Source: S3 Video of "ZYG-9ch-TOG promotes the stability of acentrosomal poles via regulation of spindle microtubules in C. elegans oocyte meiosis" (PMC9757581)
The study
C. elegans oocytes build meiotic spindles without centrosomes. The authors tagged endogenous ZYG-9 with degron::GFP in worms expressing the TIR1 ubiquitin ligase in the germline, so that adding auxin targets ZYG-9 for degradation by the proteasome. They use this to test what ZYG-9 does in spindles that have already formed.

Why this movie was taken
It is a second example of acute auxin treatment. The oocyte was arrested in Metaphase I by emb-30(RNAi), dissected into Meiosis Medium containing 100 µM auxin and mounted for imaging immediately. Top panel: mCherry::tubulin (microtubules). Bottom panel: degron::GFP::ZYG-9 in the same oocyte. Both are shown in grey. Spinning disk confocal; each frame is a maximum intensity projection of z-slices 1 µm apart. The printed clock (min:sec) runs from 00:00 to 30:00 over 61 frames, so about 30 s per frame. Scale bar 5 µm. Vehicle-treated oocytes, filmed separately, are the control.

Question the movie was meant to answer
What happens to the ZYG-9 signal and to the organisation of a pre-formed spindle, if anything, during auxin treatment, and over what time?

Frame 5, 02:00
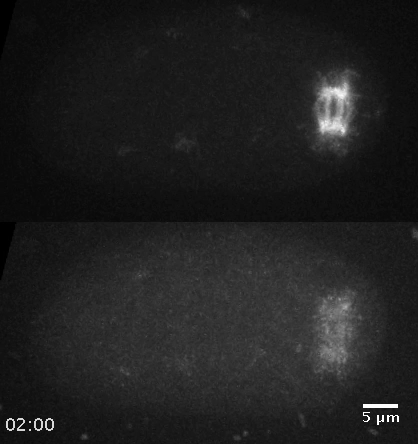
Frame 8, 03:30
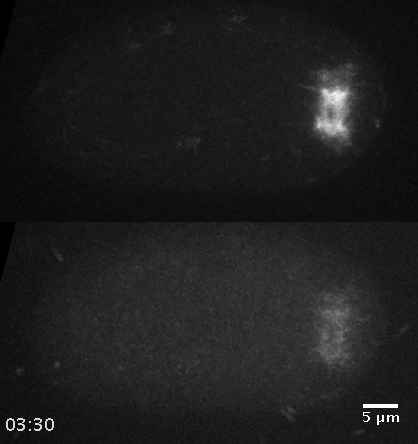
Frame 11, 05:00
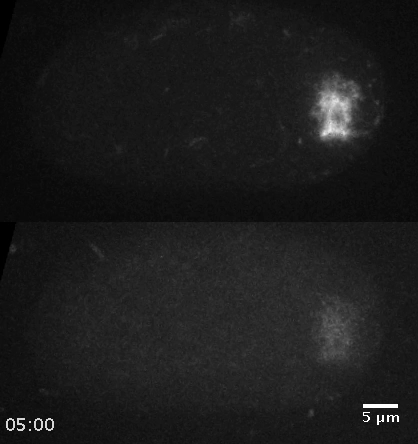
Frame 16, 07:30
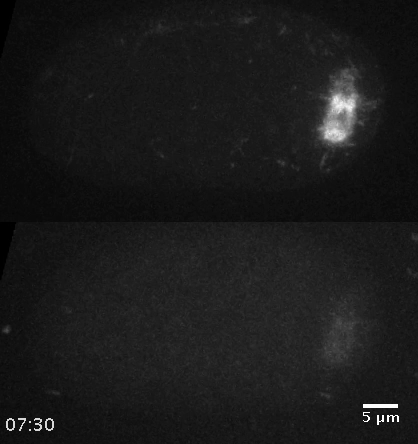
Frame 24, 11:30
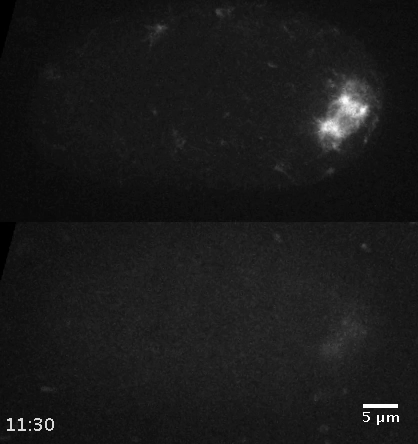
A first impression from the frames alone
Cortical microtubule foci recur at nearly fixed sites for many minutes, often as pairs about 9-10 µm apart on each flank. Seen: on the flank that later indents, a tubulin focus is visible at roughly the same mid-cell position at 02:00-04:00, 10:00-12:30 and 16:00-19:30, and a pair is there at 24:00-27:30 and 30:00. On the opposite flank, two foci persist from about 13:30 to 18:30, and one drifts only a few µm until about 27:00. By eye against the scale bar, pair spacing is about 9-10 µm on both flanks. Inference: these may be lasting cortical nucleation or anchoring sites, spaced by competition for tubulin or by a cortical pattern, rather than random microtubule collisions. The notes record dynamic clusters but not site memory or spacing. Identity across the gaps between sightings is not proven.

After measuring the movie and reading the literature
Microtubule clusters persist, drifting, near cell edge
In one worm oocyte losing the protein ZYG-9, a few star-shaped microtubule clusters near the cell edge can each be followed for about 7 to 13 minutes while they drift, but most detected clusters are brief and a regular spacing between them is not shown.

What cannot be tested comes first. This is one oocyte, without a whole-oocyte vehicle movie and without markers for cortex, poles or nucleation. Five other movies were opened and none can score the finding. Fixed sites and spacing came out against, or too weak.

Seen: star-shaped microtubule clusters lie near both long flanks and almost never in the interior (2 detections, against 125 and 96). Kymographs show continuous traces. With steps limited to 1.43 um, 2 of 32 upper-flank tracks last 10 minutes or more, the longest 13 minutes; 0 of 37 lower-flank tracks do, though two last about 7-8.5 minutes. Shifting each frame's whole pattern at random gives 95th percentiles of 11 and 12 frames, about 5.5-6 minutes. So a minority outlast chance, and most are brief.

A cluster followed for 30 minutes appears only if steps of 2 um are allowed; stricter linking breaks it, and with 1-um steps nothing reaches 10 minutes. Sightings on the lower, later indented flank cannot be joined across the long gaps: pattern memory is zero at 10 minutes, whereas the upper flank keeps 0.34 at 15 minutes. The clusters drift, by up to about 8 um, and do not move as one rigid rotation.

Pairs 9-10 um apart are there when both clusters are visible, but this is about two pairs read many times. Two clusters are present in 36 of 61 upper and 18 of 61 lower frames, three or more in 12 and 11. No spacing rule follows.

The clusters precede depletion: in frames 1-10, 26 of 32 readings carry excess ZYG-9, falling to 12 of 104 late, with 5 expected by chance. Cluster signal rises as GFP falls. That ZYG-9 loss causes the rise is untested here, though published RNAi data agree.

Figures 1, 2, 3, 6 and S1 and the passages read do not report these clusters. The nearest paper, PMC10569601, already describes sub-cortical foci and their increase after zyg-9(RNAi), suspecting overlaps. Linear elements offer a possible scaffold, untested here. What is left as new is that a few such foci in one arrested oocyte can be followed for about 7-13 minutes while drifting. Self-held asters and drifting anchored sites remain open. Whole-oocyte stacks with vehicle control, KNL-1 and ASPM-1 would decide.

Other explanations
1. Chance overlaps of microtubules, the published suspicion: against, tracks and upper-flank memory above the null; for, most tracks are brief, lower-flank memory is gone by 10 min, and lower foci vanish around frames 13-18 and 29-32. May explain most foci; about 0.2 as the sole explanation. 2. Self-organised mobile asters without an anchor: for, drift, changing shape, mobile ectopic poles near the spindle in zyg-9 mutants. About 0.4; untested for pole proteins. 3. Lasting cortical nucleation or anchoring sites, drifting with the cortex: about 0.2; against, one rigid rotation of all foci is not supported (upper/lower shift correlation 0.15) and lower-flank memory is lost. 4. Patterned spacing: about 0.07; two pairs, post hoc window, extra foci. 5. Debris, bleed-through or display artefact: about 0.03; all frames distinct, shapes change, GFP fades at the foci while tubulin stays bright. Cropping removes part of the upper flank late on.

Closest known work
Nearest: PMC10569601 (opened by passages): sub-cortical microtubule foci in control ex utero oocytes, more after zyg-9(RNAi) and klp-7(RNAi), suspected overlaps. Same structure; there, RNAi and counts at anaphase B. In the passages read, no lifetime or track of individual microtubule foci; that is what is left as new. PMC13245919 (opened by passages): linear elements co-localise with microtubule accumulations and stay relatively stationary to anaphase I; no ZYG-9 passage was returned. PMC7328010 (opened by passages): more cortical microtubules after ZYG-9 knockdown. PMC9851561 (opened by passages): cortical and spindle microtubule levels vary over time; mobile ectopic poles near the spindle. PMC11288632 (opened by passages): cortical microtubules and streaming. PMC7571700 (abstract listing only).

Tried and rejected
Half-hour single focus: exists only with 2-um steps, breaks at 1.43 um. Independent-position null replaced by whole-frame shifts. Single rigid rotation: correlation 0.15. Forced backward tracking of the lower-left focus: noise before frame 43, so early lower spacings discarded. First angular-shift test failed with an index error and was rerun. Edge foci in S2 and S4: crops too tight. S1 average: uninformative. Regular lattice: about two pairs, not usable. Complete loss of ZYG-9 from late foci: 12 of 104 above a 5% cut-off, so not claimed.

